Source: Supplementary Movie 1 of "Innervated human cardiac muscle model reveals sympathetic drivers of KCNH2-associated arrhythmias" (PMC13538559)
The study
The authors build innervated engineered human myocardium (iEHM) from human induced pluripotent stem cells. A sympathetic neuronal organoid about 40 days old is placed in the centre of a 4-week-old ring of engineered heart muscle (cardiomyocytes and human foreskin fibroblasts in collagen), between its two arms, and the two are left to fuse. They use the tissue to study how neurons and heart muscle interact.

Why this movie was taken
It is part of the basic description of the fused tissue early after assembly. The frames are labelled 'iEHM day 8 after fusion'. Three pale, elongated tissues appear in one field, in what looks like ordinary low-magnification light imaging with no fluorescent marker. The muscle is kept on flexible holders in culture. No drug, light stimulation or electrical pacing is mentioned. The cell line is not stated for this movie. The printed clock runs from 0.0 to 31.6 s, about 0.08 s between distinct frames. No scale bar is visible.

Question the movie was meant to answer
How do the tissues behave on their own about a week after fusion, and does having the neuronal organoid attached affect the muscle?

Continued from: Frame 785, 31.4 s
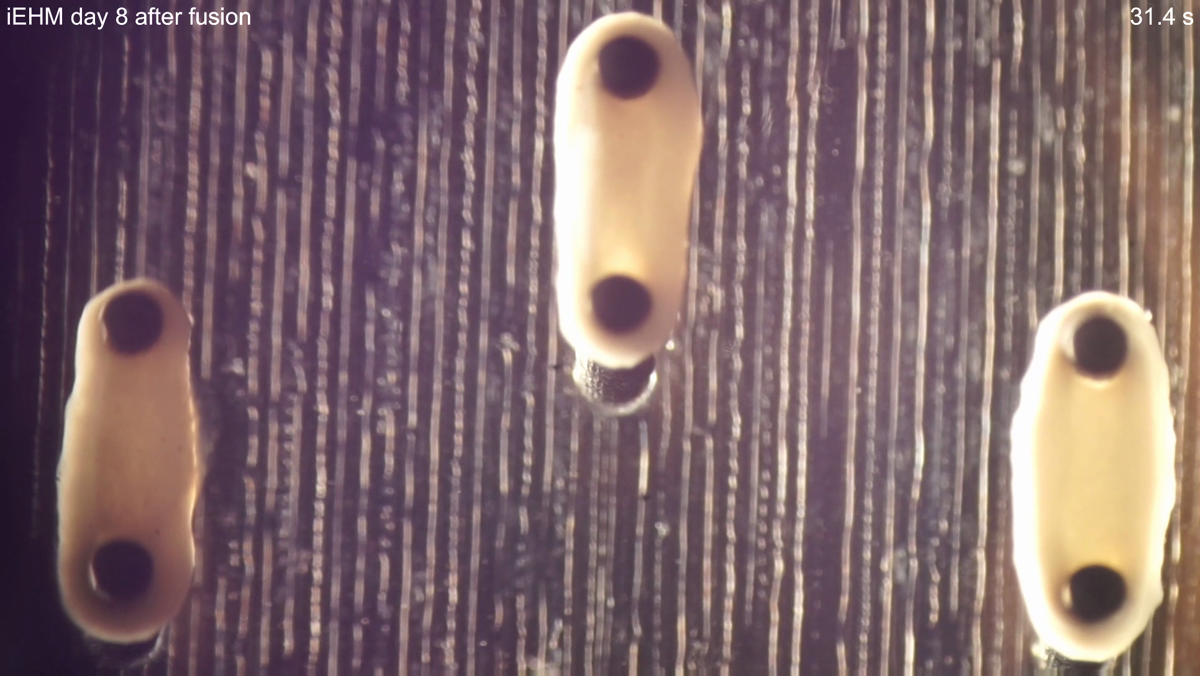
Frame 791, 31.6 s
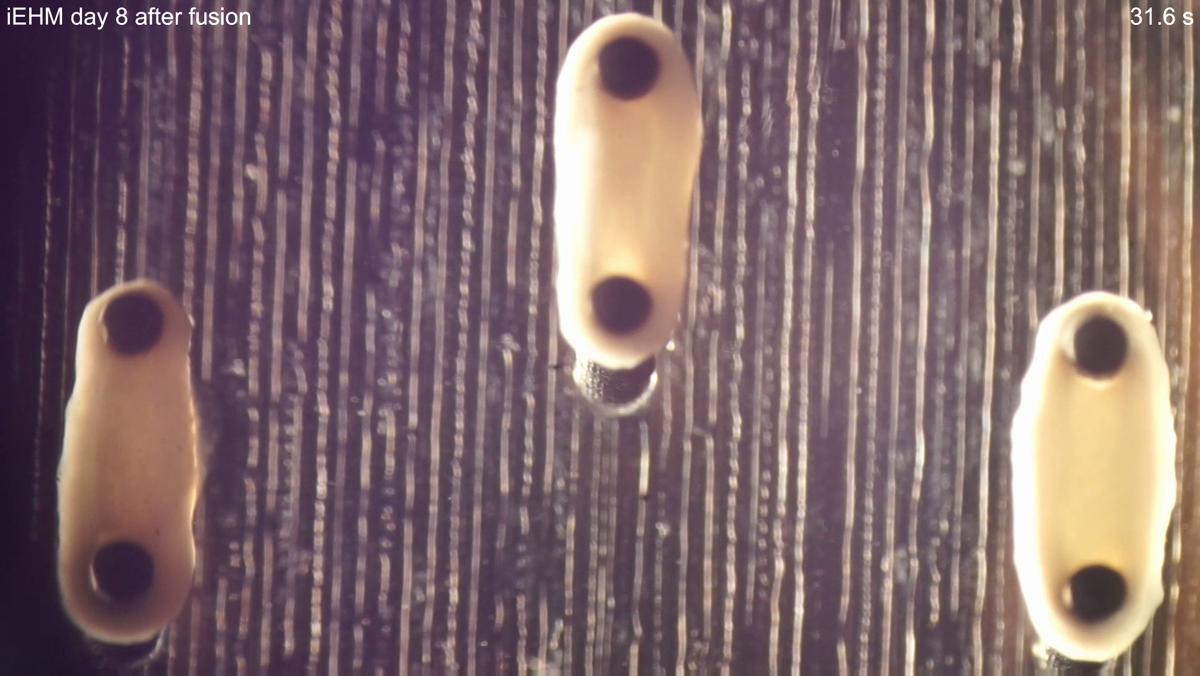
All three rings rest as the movie ends, their cardiomyocytes between beats and their muscle held at resting length by the posts. Post spacing in each ring stays the same within measurement error. The middle ring has now passed the roughly 0.6 s delay at which its early extra beat began near 3.7 s, without re-firing, so that couplet again looks occasional rather than a feature of every beat. Pacemaking cells in each ring are presumably drifting back toward threshold.

Over the whole recording, each fused tissue contracts and re-lengthens without any mentioned pacing and at its own rate. The left ring beats about 54 times per minute and fairly regularly. The right ring beats about 14 times per minute, with all but one interval near 4.2 s. The middle ring beats 10 times in 31.6 s, with intervals from 0.6 to 7.1 s. None weakens visibly. The attached organoid has therefore not abolished excitability or contraction by day 8. Whether it alters rate, regularity or force can't be judged from these tissues alone: that would need organoid-free rings, or selective stimulation of the neurons with and without β-adrenergic blockade.

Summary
In each fused tissue, spontaneously active cardiomyocytes probably trigger an electrical wave that spreads through gap junctions. Calcium release then drives contraction, which draws the ring's two posts together. As calcium is cleared, cross-bridges release and the bent posts re-stretch the muscle. Calcium and voltage are inferred here; only the shortening is seen.

Each beat lasts about 0.4 to 0.5 s in every ring, but the rates differ about fourfold. The left ring beats 28 times, about 54 per minute, at intervals of 1.0 to 1.5 s and about 3% shortening. The right ring beats 7 times (2.9, 7.1, 11.3, 15.3, 19.45, 24.8 and 29.0 s), shortening by 3.5 to 4%; its intervals are 4.0 to 4.2 s except for one of 5.3 s. The middle ring beats 10 times (1.0, 3.3, 3.9, 8.3, 11.0, 14.2, 17.45, 20.0, 27.1 and 31.0 s), including a couplet and a 7 s pause. Its full beats shorten it by 6.5 to 7%. None of the rings weakens visibly, and all three are at rest at 31.6 s.

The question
The movie answers the first part. Fused tissues contract and relax on their own at day 8, each as a whole and at its own rate: one fairly regular and fast, one slow and mostly regular, one irregular. The 3.1–3.3, 19.9–20.4 and 26.9–27.4 s frames show this well: opposite posts move toward each other and then apart, which shared drift cannot do.

It does not answer whether the organoid affects the muscle. The organoid has not abolished beating, but this movie has no organoid-free ring, pre-fusion recording, neuronal marker, stimulation or blocker. The paper's Supplementary Movie 12 does include an organoid-free ring. In its first minute without light that ring beats about every 7 s and the optogenetic iEHM beside it about every 8 s. Under light the iEHM beats about every 3.3 s and the organoid-free ring stays slow. Slow spontaneous beating therefore needs no organoid, and the neurons can speed the muscle when driven, at least in that tissue, whose age is not shown. Other work agrees: neuron-free human engineered heart tissue beats by itself at 40–70 per minute (PMC3197640), and sympathetic neurons co-cultured for 7 days left the resting rate unchanged but sped it when stimulated (PMC13464303).

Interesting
1. The middle ring fired a couplet (3.3 and 3.9 s) and paused from 20.0 to 27.1 s while its neighbours kept beating. Both are secure at full frame rate. Competing pacemaking sites, triggered activity, failed conduction or neuronal noradrenaline could explain them. Neuron-free rat engineered heart tissue also alternates bursts with long pauses, in the presence of adrenaline (PMC4160570), so irregularity alone is no sign of neurons. Optical voltage and calcium mapping, with and without β-blockade, in rings with and without organoids would test this.

2. Three tissues made the same way and filmed in one field differ fourfold in rate. Low temperature slows such cells (PMC10098744), but a shared dish makes it an unlikely sole cause. Pacemaker-cell content, maturity or differing neuronal input could each contribute. Apparent synchrony between rings is an overlap of different rhythms: the middle ring's beats fall at scattered points in the left ring's cycle, though ten beats cannot exclude very weak coupling. Rate measured before and after fusion in the same ring would test the causes.

3. The middle ring shortened by 6.5 to 7% after any interval from 2.2 to 7.1 s, but by only about 5% after 0.6 s. Calcium release may recover within about 2 s and gain little from longer rest, perhaps reflecting immature handling. Confidence is limited because there is only one early beat. Test with programmed rest intervals, force recording and caffeine-evoked calcium release.

